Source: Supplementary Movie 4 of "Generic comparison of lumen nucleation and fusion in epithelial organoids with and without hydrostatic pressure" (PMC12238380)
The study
The authors seed controlled numbers of cells in microfabricated cavities and follow how lumens appear and change in number in MDCK cysts, mouse pancreatic spheres and an epiblast model made from mouse embryonic stem cells. They combine imaging, mechanical perturbations and simulations.

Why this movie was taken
It belongs to the live description of the early stage of pancreatic spheres. Cells were freshly dissociated from the pancreas of E13.5 CD1 mouse embryos, seeded in laminin-coated cavities, covered with Matrigel and grown in sphere medium containing FGF2 and the ROCK inhibitor Y-27632. No perturbation is described for this movie. The images are label-free phase contrast, so grey levels do not report any specific molecule. Single panel; printed clock in hh:mm, 00:00 to 06:30, 14 frames, so about 30 min apart if evenly spaced. It is unsure what event the clock's zero marks. Scale bar 5 µm.

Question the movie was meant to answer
How do these pancreatic cells and the contact between them change over time, and does a lumen appear, and if so where and when?

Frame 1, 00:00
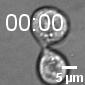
Two pancreatic progenitor cells, freshly dissociated from the E13.5 epithelium, are at the start of rebuilding a tissue from a minimal contact. In the embryo such cells are polarised around ducts. E-cadherin adhesions hold neighbours together, actomyosin tension sets how far the contact spreads, and the apical faces enclose a lumen that is inflated by ion and water transport. Dissociation disrupts those junctions and usually polarity too, so a doublet must re-adhere, decide where its apical side lies, and seal and fill a cavity. Laminin and Matrigel supply outward, basal cues. Y-27632 inhibits ROCK, lowering contractility and favouring survival; its effect on contact spreading is harder to predict, because tension at the contact restrains spreading while tension at the free surfaces drives it. The movie asks whether the contact grows and whether a lumen opens there or elsewhere.

For now the cells are barely joined. Each is rounded, the upper about 12.5 µm across and the lower about 11 µm, and tapers into a neck only 1–2 µm wide, with a deep cleft between them, so cortical tension still outweighs adhesion. The tapering could mean that two cells have just touched through protrusions, or that sisters remain linked after division; this frame alone cannot separate these. Refractile granules, perhaps vesicles or lipid droplets, lie in both cytoplasms, some toward the contact in the upper cell, but no lumen is visible between the cells.

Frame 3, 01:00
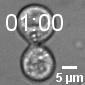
The two progenitors are turning a point-like attachment into a true cell–cell contact. The neck stays about 1.5 µm wide for the first half hour, then broadens to roughly 3 µm by 01:00. The lower cell loses much of its taper, and the cleft between the cells becomes shallower. Adhesion is therefore starting to gain on cortical tension. In other cell doublets, contacts expand as cadherins engage and actomyosin is cleared locally from the contact (PMC3722483). Whether the ROCK inhibitor helps is open: it should lower tension at the contact, but also at the free surfaces, and in pig embryos it blocks compaction (PMC4830244).

The slow widening argues against a furrow still closing. The authors' caption also classes this pair as cells that meet, and in their companion movie of a dividing pancreatic cell the sisters already share a straight contact about 8 µm long in the first frame after division. Two separate cells meeting is therefore the better reading, though their meeting is not in view.

Inside the upper cell, a rounded, bright-centred body about 2 µm across, with a smaller granule beside it, now lies right behind the contact. It may be a vesicle or vacuole being delivered there, but granules already lay on this side and their contents are unknown. No lumen is visible between the cells.

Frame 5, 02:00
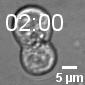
The progenitors are now compacting into a true doublet. Their contact jumps from about 3 to 7–8 µm in the first half hour, then widens more slowly to about 10 µm, nearly a cell's width. Meanwhile the pair shortens by about 2 µm end to end and the cleft flattens to a shallow notch. Adhesion and lowered tension at the interface are evidently winning over cortical tension at the free surfaces. The slower second step might mean that these forces are nearing balance, but two half-hour intervals cannot show a plateau, and nothing here reports what the ROCK inhibitor contributes.

The spreading begins asymmetrically. At 01:30 the upper cell flares over the shoulder of the lower one, which stays domed, suggesting a softer or more protrusive upper cortex. By 02:00 the boundary is flatter overall but irregular.

The rounded body behind the contact is no longer identifiable at 01:30, so its proposed delivery there is unsupported. Granules and dark patches now line the interface; they could be vesicles, membrane folds or trapped fluid, but no distinct lumen is visible.

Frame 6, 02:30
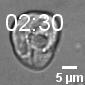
The two progenitors abruptly merge their outlines into one compact, egg-shaped body. The notch between them disappears, and the pair shortens from about 23 to 19 µm while broadening from about 13 to 16 µm. Its projected area hardly changes, about 240 µm², so this is reshaping rather than growth. Adhesion now seems to outweigh cortical tension at the cleft, so the free surfaces join smoothly.

The cells have also rearranged. The former transverse interface is no longer traceable, and a thin dark line about 5 µm long now runs lengthwise through the lower part. It may be the contact after the cells rolled or slid past each other, or a membrane fold. The contact reading gains some support from the authors' companion movie of sister cells, where a similar line is clearly the contact and ends inward at a dark pocket.

At the inner end of the line lies a rounded compartment about 5 µm across with a sharp, partly bright border. This is the first lumen candidate, but its grey, textured interior also fits a nucleus or vacuole; persistence and growth would help decide.

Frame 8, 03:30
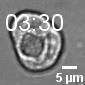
The doublet is now probably opening and inflating a lumen. The compartment seen at 02:30 persists and grows from about 5 µm to 6–7 µm by 03:00 and 7–8 µm by 03:30, roughly a threefold rise in volume if it is spherical. Its rim is dark inside and bright on the cell side, the same order as at the outer cell–medium boundary, as expected for watery fluid. Steady enlargement makes a nucleus less likely, and the single pancreatic cell in the authors' companion movie shows no such sharp-bordered compartment before it divides. Focus and cell rotation could contribute, and a large vacuole is not excluded. In other epithelia, ions pumped into a sealed apical space draw water after them.

The doublet also grows a little in outline, lengthening from about 19 to 21 µm at a width of about 16 µm, so its projected area rises by about a tenth. The cavity can therefore be accommodated by the larger outline and need not thin the cytoplasm around it. One flank bulges out beside a shallow notch, while the cavity keeps an angular outline with a dented roof, hinting at modest pressure or uneven wall tension.

The lengthwise line is gone by 03:00. With no clear contact reaching the cavity, whether it lies between the cells or inside one remains unproven.

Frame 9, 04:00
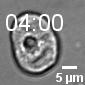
The doublet's probable lumen does not keep inflating. Within half an hour it shrinks from 7–8 µm to a rounder, dark-rimmed cavity about 4–4.5 µm across, losing roughly 80% of its volume if both are spherical and the same structure. A leak through an immature junctional seal is a good candidate: E13.5 pancreatic epithelium lets 10-kDa dextran into its lumens, and opening the junctions of pancreatic organoids collapses theirs (PMC12807866). A vacuole discharging its contents, division into smaller pockets, or a rotation that brings another section into focus would also fit.

Cytoplasm refills the space, and the side bulge retracts: the pair narrows by about 1 µm, to roughly 15.5–16 µm, while staying about 21 µm long. The lost fluid would be only a few percent of the doublet's volume, so its outline cannot show whether fluid escaped.

An oblique dark line about 6 µm long now crosses the lower part, with a small elongated pocket near the upper flank. They may be re-exposed contact, folded membrane or fluid clefts. Neither visibly joins the cavity, so its position between or inside the cells remains open.

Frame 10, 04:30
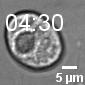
The doublet's probable lumen is large again, as if it had re-sealed and refilled. The cavity widens from about 4–4.5 to 6.5–7 µm within half an hour, roughly a fourfold volume gain if both views show the same sphere. That nearly restores its 03:30 size, so the shrinkage at 04:00 was temporary or only apparent. Leak, re-sealing and renewed ion-driven water entry would explain this, as in pulsing lumens elsewhere. Rotation bringing a different section into focus is a serious rival, because the whole pair also changes its orientation: it stays a clear oval, about 21 by 17 µm, but its long axis swings by roughly 30°.

The cavity sits off-centre, with about 3 µm of cytoplasm on one flank and 9 µm on the other. Its rim is slightly fainter than at 03:30, but its interior is as dark and as smooth as then, as expected if the same fluid-filled space has come back. A vacuole would look alike, so this does not settle where it lies. The oblique line and small pocket are gone. A faint bright streak now descends from the cavity's inner edge, possibly the cell–cell contact, but this is too indistinct to place the cavity between the cells.

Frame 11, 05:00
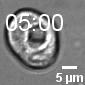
The doublet keeps its probable lumen at about the same volume but moves it across the pair's midline. The cavity is now about 6 µm wide and perhaps 7–8 µm long, with its upper end hard to place. Its centre has shifted about 4 µm relative to the pair, from about 2.5 µm on one side of the middle to 1.6 µm on the other, so the formerly thin flank is now about 6 µm thick and the opposite one about 3 µm. The pair stays oval, about 20 by 16 µm, while its long axis turns back by roughly 15°. The cells have probably rolled or slid around each other, carrying the cavity along; flow of cytoplasm around it is also possible.

The cavity's sharp border, dark inside and strongly bright outside, again favours watery fluid over a nucleus. A dark bar crosses the cavity above a paler pocket, perhaps a membrane ledge or a second compartment overlapping in depth.

Outside the wall, a curved dark line about 6 µm long could be the cell–cell contact or a fold. It does not clearly reach the cavity, so a large vacuole remains possible.

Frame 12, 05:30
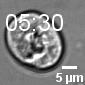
The doublet's probable lumen loses its smooth, inflated form and breaks into irregular pockets. The single sharp-walled cavity of 05:00 becomes a ragged region about 4 µm wide and 6–7 µm long, with dark patches around brighter material and a separate dark pocket about 2 µm across nearer the surface. Walls buckling inward as pressure falls would fit, perhaps through another leak, but the cavity could also have split into small lumens, or rotation may show its folded wall from another side.

The pockets and a bright, angled band now form an almost continuous path from the cavity to the lower flank, meeting the outer boundary near a slight indentation. A domed lobe lies on one side and the rest of the pair on the other. This is the best sign yet that the cavity lies on the cell–cell contact, weakening the vacuole reading, though a membrane fold remains possible. In the authors' companion movie, an irregular dark pocket on a visible contact marks the early lumen of two sister cells.

The pair stays a smooth oval, about 21 by 17 µm, and its long axis swings back toward the tilt it had at 04:30. Adhesion therefore holds while the interior reorganises, and the turning keeps rotation in play. An open route to the medium is not visible.

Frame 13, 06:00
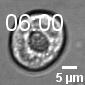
The doublet again has a single rounded cavity about 7 µm across, so the break-up at 05:30 was brief or only apparent. Its probable lumen could have refilled by ion-driven water entry, pushing buckled walls apart, or small pockets could have fused. This is the second return to 6.5-7 µm after a smaller or irregular phase, which would fit a leaky seal that repeatedly fails and recovers. Rotation of a persistent, lobed cavity could produce the same sequence.

The cavity is now nearly central, with about 4-6 µm of cytoplasm around it. Its low-density look and sharp border favour watery fluid; the mottling inside may come from the walls above and below, although it keeps a large vacuole or nucleus from being excluded. Bright granules crowd its border and could be vesicles, but no delivery is visible.

The pockets and angled band that reached the surface are gone, so the case for a cavity on the cell-cell contact is no stronger. The pair remains compact, about 18-20 µm across.

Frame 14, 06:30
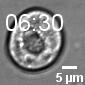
The doublet ends the movie holding its probable lumen at about 7 µm across, so fluid entry and loss, if they drive its size, roughly balanced over this half hour. The dips at 04:00 and 05:30 have not led to lasting collapse, which still suits a leaky seal, or a persistent cavity seen from changing angles. Its border stays dark and sharp on two sides but blurs on one flank, probably through tilt or a folded wall, and its interior remains mottled.

Two dark pockets about 1.5–2 µm across, with bright borders, now lie in the cytoplasm between the cavity and the outer surface. They could be vacuoles, small fluid clefts or new micro-lumens; nothing shows them joining the cavity.

The pair stays compact, about 21 by 18 µm, with no traceable contact. The movie therefore supports rapid compaction followed by a cavity of fluctuating appearance from about 02:30. That cavity is off-centre at first, by about 2.5 µm, and lies within about 1 µm of the middle at the end. Its look matches the lumen that forms between known sister cells in the authors' companion movie, so a lumen is the best reading, but the frames do not prove that it opened between these cells.

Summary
Dissociated pancreatic progenitors rebuild tissue in two mechanical steps. Adhesion first overcomes cortical tension and draws the cells together; fluid pressure can then hold a cavity open if junctions seal. Adhesion, polarity and ion transport are known from other epithelia and are not visible in phase contrast.

At 00:00 two rounded cells share a neck 1–2 µm wide; the authors' caption classes them as cells that meet, not sisters. The contact reaches about 3 µm by 01:00, 7–8 µm by 01:30 and nearly a cell's width by 02:00. By 02:30 the notch is gone and the pair forms one egg-shaped body of unchanged projected area. Whether the ROCK inhibitor helped is unknown; it blocks compaction in pig embryos (PMC4830244). A compartment about 5 µm across appears in that same frame and reaches 7–8 µm by 03:30. It looks much smaller at 04:00 (about 4–4.5 µm), large at 04:30–05:00, ragged at 05:30, and about 7 µm again at 06:00–06:30. Between 02:30 and 05:30 the body stays oval while its long axis swings by up to 30° between frames; only by 06:00–06:30 is it nearly round. Leakage and refilling could explain the cavity's fluctuations, but so could this turning or a changing focal section.

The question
The movie answers this partly. It shows clearly that the contact grows from a narrow neck to nearly a cell's width (00:00–02:00) and that the cells then compact into one body (02:30). A probable lumen appears between 02:00 and 02:30, off-centre at first and near the middle by 06:00–06:30. Its dark, sharp border favours watery fluid, and its recurrence favours a lasting structure. In the companion movie (Supplementary Movie 3), a cavity with the same dark interior and bright surround forms within about an hour after division of a pancreatic cell, starting as a dark pocket on the visible contact. The undivided cell shows nothing like it for 4.5 h. This makes a nucleus unlikely and a lumen the best reading.

Where it opened is unresolved here. The contact cannot be traced after compaction; the line at 02:30 and the band at 05:30 suggest an origin on it, as in the sister pair. A large vacuole remains possible without membrane, apical or junction markers.

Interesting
1. The cavity appears together with compaction. The closing cleft might trap medium, rather than the cells first secreting fluid, or an internal vacuole might enlarge. The timing is clear to within 30 minutes, but the cause is a guess. Fluorescent dextran in the medium, a membrane dye and faster 3D imaging would separate these.

2. The cavity seems to shrink or break up twice (04:00, 05:30) and recover. An immature seal might leak and re-form: E13.5 pancreas lets 10-kDa dextran into its lumens, although mature spherical organoids exclude it (PMC12807866). I am moderately sure that its appearance changes, but not that its volume does. Volumetric imaging with ZO-1 and dextran, with and without ion-transport inhibitors, would test this.

3. The body's outline becomes larger than compaction of two cells predicts. Assuming near-spherical shapes, its volume roughly doubles, far more than a 7 µm cavity adds. Yet projected area is constant through the merger (about 240 µm²) and then rises only to about 300 µm², so much of the doubling may come from assuming the merged pair is as thick as it is wide. The single cell in the companion movie also widens, from about 11 to 14 µm, with no partner. Flattening, swelling or growth is therefore more likely than an unseen cell joining. Confidence is low from single sections; nuclear and membrane labels in 3D would give cell number and volume.

